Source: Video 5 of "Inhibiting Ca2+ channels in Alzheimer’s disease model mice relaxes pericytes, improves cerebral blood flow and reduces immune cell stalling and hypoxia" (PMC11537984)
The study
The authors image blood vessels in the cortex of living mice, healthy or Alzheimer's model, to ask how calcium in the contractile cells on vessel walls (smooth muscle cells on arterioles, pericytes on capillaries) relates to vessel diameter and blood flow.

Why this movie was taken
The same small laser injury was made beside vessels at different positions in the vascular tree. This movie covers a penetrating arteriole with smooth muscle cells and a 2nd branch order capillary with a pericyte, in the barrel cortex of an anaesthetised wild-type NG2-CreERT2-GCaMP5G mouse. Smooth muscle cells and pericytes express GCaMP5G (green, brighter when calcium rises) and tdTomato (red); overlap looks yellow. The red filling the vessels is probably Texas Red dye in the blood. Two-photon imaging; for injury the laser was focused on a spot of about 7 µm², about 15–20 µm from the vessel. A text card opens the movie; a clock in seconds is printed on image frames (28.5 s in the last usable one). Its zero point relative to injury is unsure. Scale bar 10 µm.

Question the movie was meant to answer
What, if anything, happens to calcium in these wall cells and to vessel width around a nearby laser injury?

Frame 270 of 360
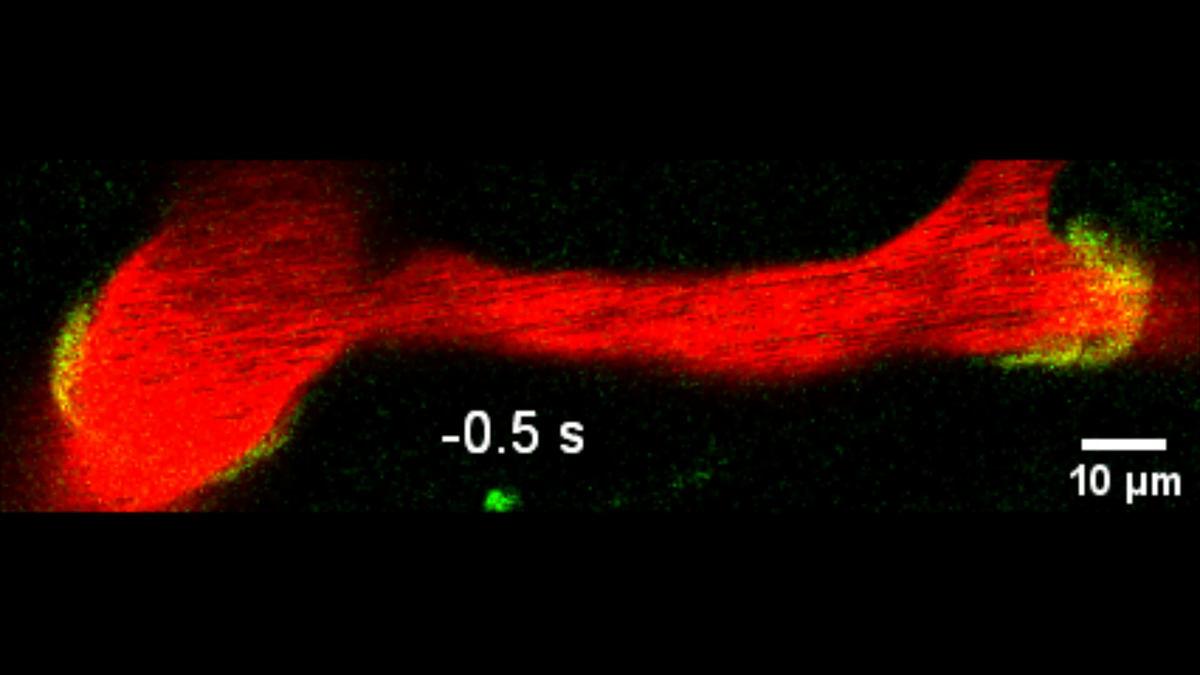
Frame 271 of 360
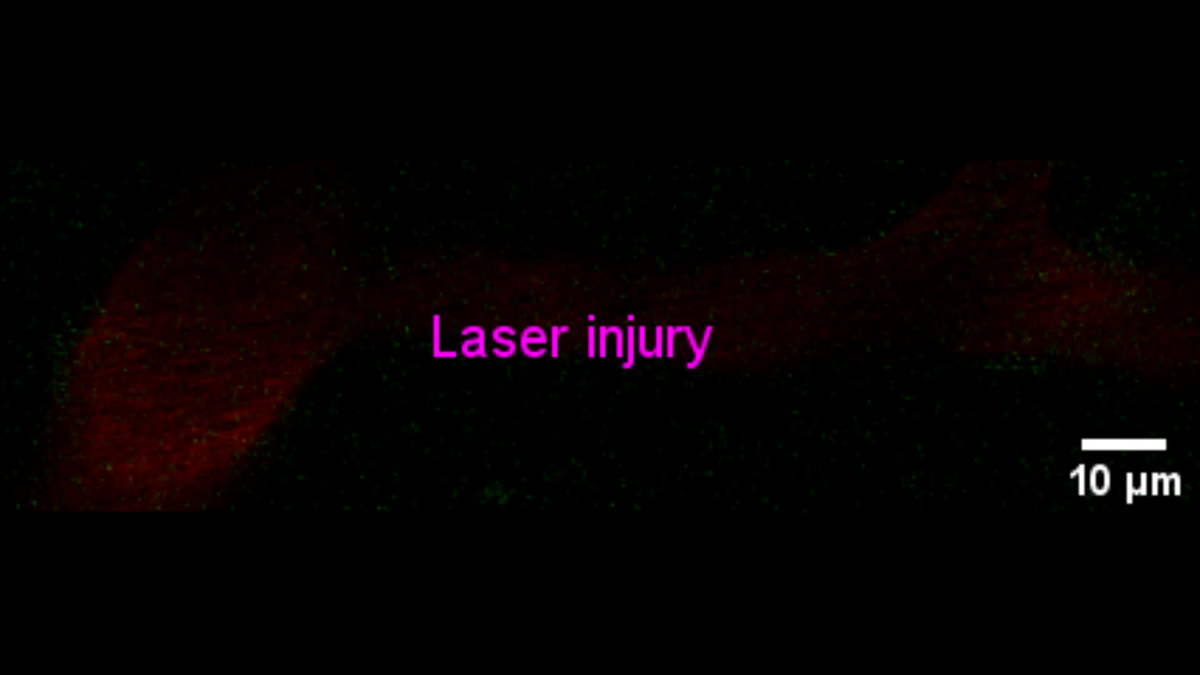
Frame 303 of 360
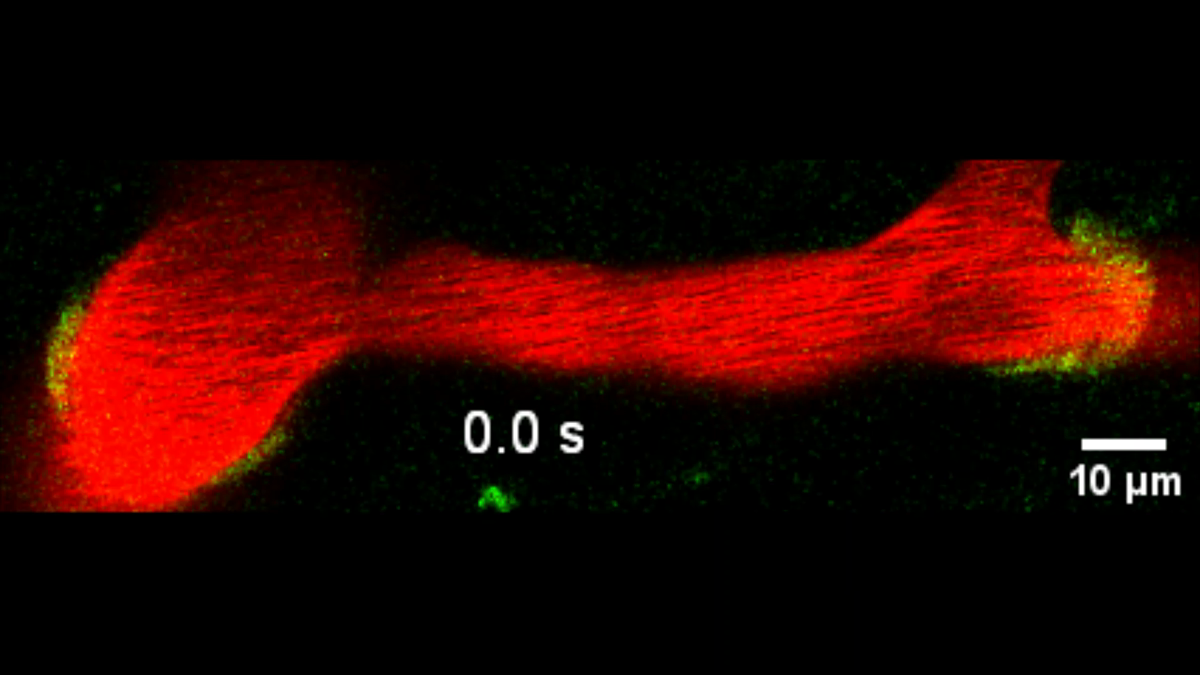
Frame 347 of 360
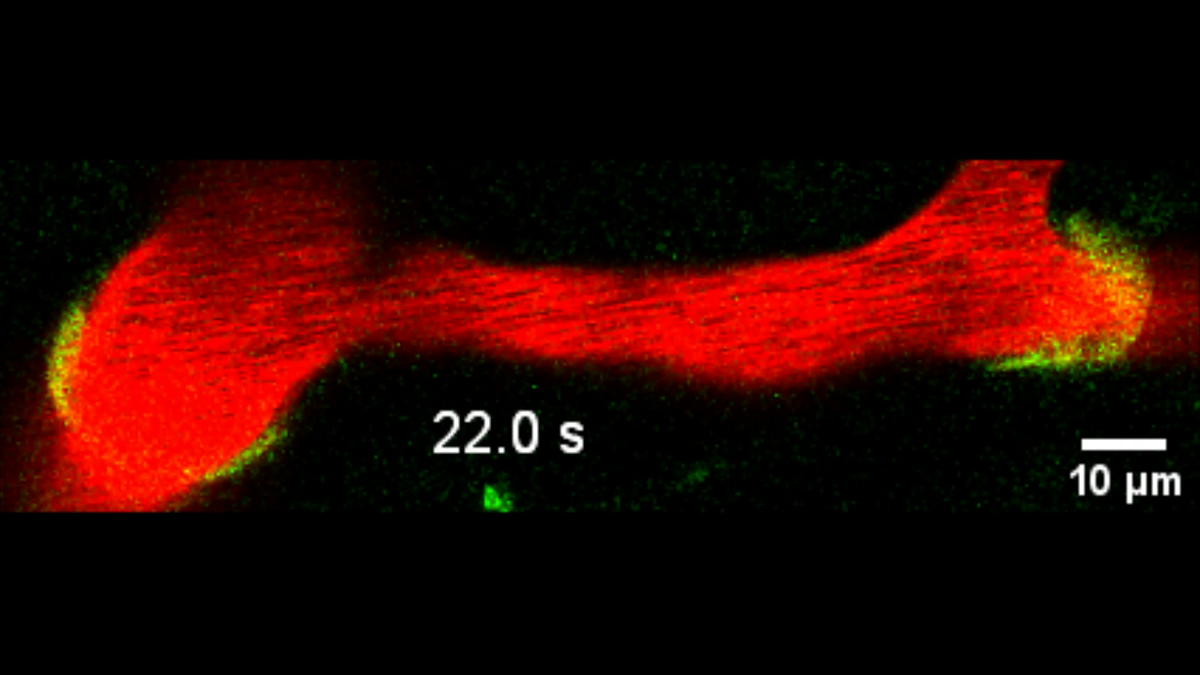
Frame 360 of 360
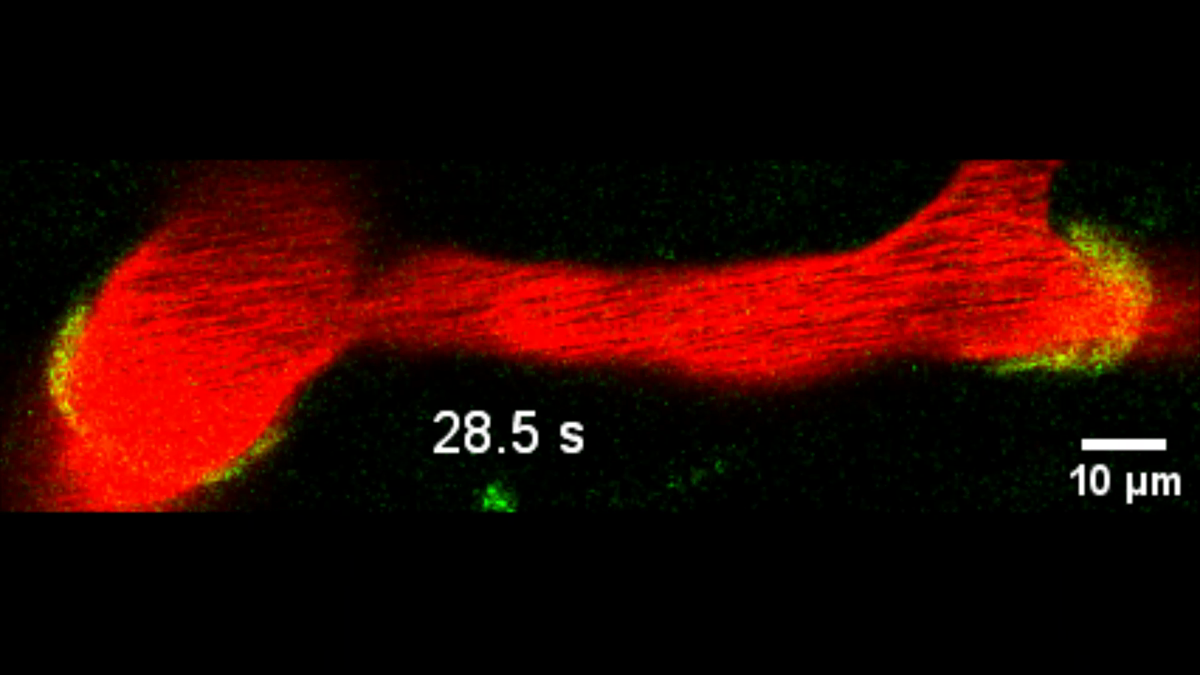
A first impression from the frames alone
Nearby injury is followed by transient dilation with lower wall-cell calcium, not by the absence of a response. Seen: the title card states only 'no contraction', but the notes measure the branch at about 30% above baseline at 5 s, the fork about 11% and the arteriole about 9%. GCaMP5G falls about 15–25% in both cell types, and everything returns between about 14 and 17 s. Labelled walls move outward and come back, so brighter dye alone does not explain it. Known: lower calcium relaxes smooth muscle, and potassium can dilate cortical vessels through Kir channels. Inference: the burn releases a net dilating signal in this proximal zone. The dimming may partly reflect stretching, focus shift or bleaching.

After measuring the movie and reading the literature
Vessels near the arteriole widened after laser burn
In the one movie used to show that a tiny laser burn does nothing to vessels near the arteriole, the branch is about a quarter wider in the first seconds afterwards and returns within about 17 to 22 seconds, while calcium signal in its wall cells is lower; without a sham exposure the cause is unknown.

The cause cannot be tested here: there is no sham exposure, and this is the only proximal-injury movie. What follows is one event in one movie.

The movie is presented as a null, with no contraction. That is right as worded, but the vessels do change. When imaging resumes the branch is already wider; over 3-8 s it averages 19-37% above its earlier width at three cuts, and the arteriole about 7%. At the fork pericyte the widening is smaller, about 8% on a vertical cut. None of 484 pre-injury steps (overlapping, from 30 s of record) is as large for branch, arteriole or any labelled cell. The two arteriole wall crescents move outward in opposite directions by 1.2 and 0.7 um, the fork pericyte by about 1 um, and return by 17-22 s. Brighter dye or sideways drift cannot do that.

Following the moving wall, GCaMP falls to 0.79 in smooth muscle and 0.86 in the fork pericyte and later recovers above baseline. Smooth-muscle green is low before the arteriole widens, which argues against stretch alone. Against a pure calcium reading, a background spot shifted by 3-4 pixels and dimmed in a fixed region, although its integrated signal held early on. Some focus change probably adds to the dimming.

The same outline measurement finds constriction in 3 of 3 distal clips of Video 4, with soma calcium about doubled. So it detects both signs.

The paper says proximal diameter and calcium were not modulated. Its 'post' still from this preparation is visibly dilated, and its 1st-2nd order group plot starts near 1.07 for diameter and 0.9 for calcium, decaying over about 20 s, p=0.8. The arteriole plot does not recover in that way (p=0.7), and the 0th order trace is flat. The movie is thus a strong instance of a weak, non-significant trend and does not overturn the group result.

Nearest known is PMC5290324: light alone lowers smooth-muscle calcium and dilates arterioles in naive mice. My estimate puts the burn's energy above their threshold, but at a longer wavelength. I slightly favour light or heat over a tissue signal such as potassium; chance vasomotion remains possible. The reader's observation holds; its claim that the burn releases a dilating signal is untested. What is new is one instance beside a focal burn.

Deciding test: energy-matched, sub-damage 800 nm exposure at the same spot, across several mice, with per-vessel traces.

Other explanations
1. Signal from damaged tissue (potassium/Kir, adenosine, nitric oxide, prostaglandin), the first reader's cause: about 35%. Fits speed and place; no test in movie or paper.
2. Vasomotion or systemic event by chance: about 20%. Pre-injury swings exist (0/484 as large on averaged measures, but only 30 s of record); p values of the group plot also favour it.
3. Focus or tissue movement as the whole cause: about 5%. For: spot shift and fixed-ROI loss. Against: opposite walls move apart and return; integrated spot unchanged early; spot loss outlasts the widening. A contribution to dimming is not excluded.
4. Bleaching: rejected; cells recover above baseline.
5. Dye brightness: saturated pixels rise 6.3 to 8.0%, but half-maximum widths and green walls agree; rejected as main cause.
6. Stretch-only dimming: disfavoured for smooth muscle, as green is low at 0.0 s with arteriole width 0.99. Not excluded for the fork pericyte, as the branch was already 1.14 wide then.

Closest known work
Nearest, opened: PMC5290324. Same: light lowers calcium in NG2-GCaMP6f smooth muscle, then arterioles dilate, reversibly, without neuronal activation. Differs: visible light by fibre, no burn; bulb capillary pericytes unchanged. Left as new: one instance after a focal two-photon burn, including the proximal branch and fork pericyte.
PMC11406265, opened: two-photon capillary rupture with parenchymal shams; transition-zone constriction from 10 min in awake mice. Differs in sign, time and vessel rupture; no first-minute sham data found.
PMC3197572, opened: femtosecond arteriole rupture with bleeding; no such dilation in the passages read.
PMC11537984, source, opened: plots the weak group trend.
PMC12634987, abstract only: precapillary sphincters widen about 30% in seconds on sensory stimulation.

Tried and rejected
Drift, bleaching, dye brightness and spliced frames were checked. Fixed-ROI calcium (smooth muscle 0.57) was dropped as inflated by wall movement. The pre-injury width-calcium relation is weaker (r -0.49 branch/pericyte, -0.34 arteriole/smooth muscle) and shallower than after (-0.87, -0.92), so the post-injury dimming is more than baseline coupling predicts, which may hint at some geometric loss.
Same outline method on both movies: Video 5 branch widens (first quarter 1.17-1.32); Video 4 narrows at the soma in clip 1 (0.73-0.67), at the upper branch in clip 2 (near closure, then 0.66) and in clip 3 (0.56-0.36), soma green 1.9-2.7 times at first; the clip 2 larger vessel does not widen (0.87-0.99). Ten searches found no report of this exact response; open papers only.

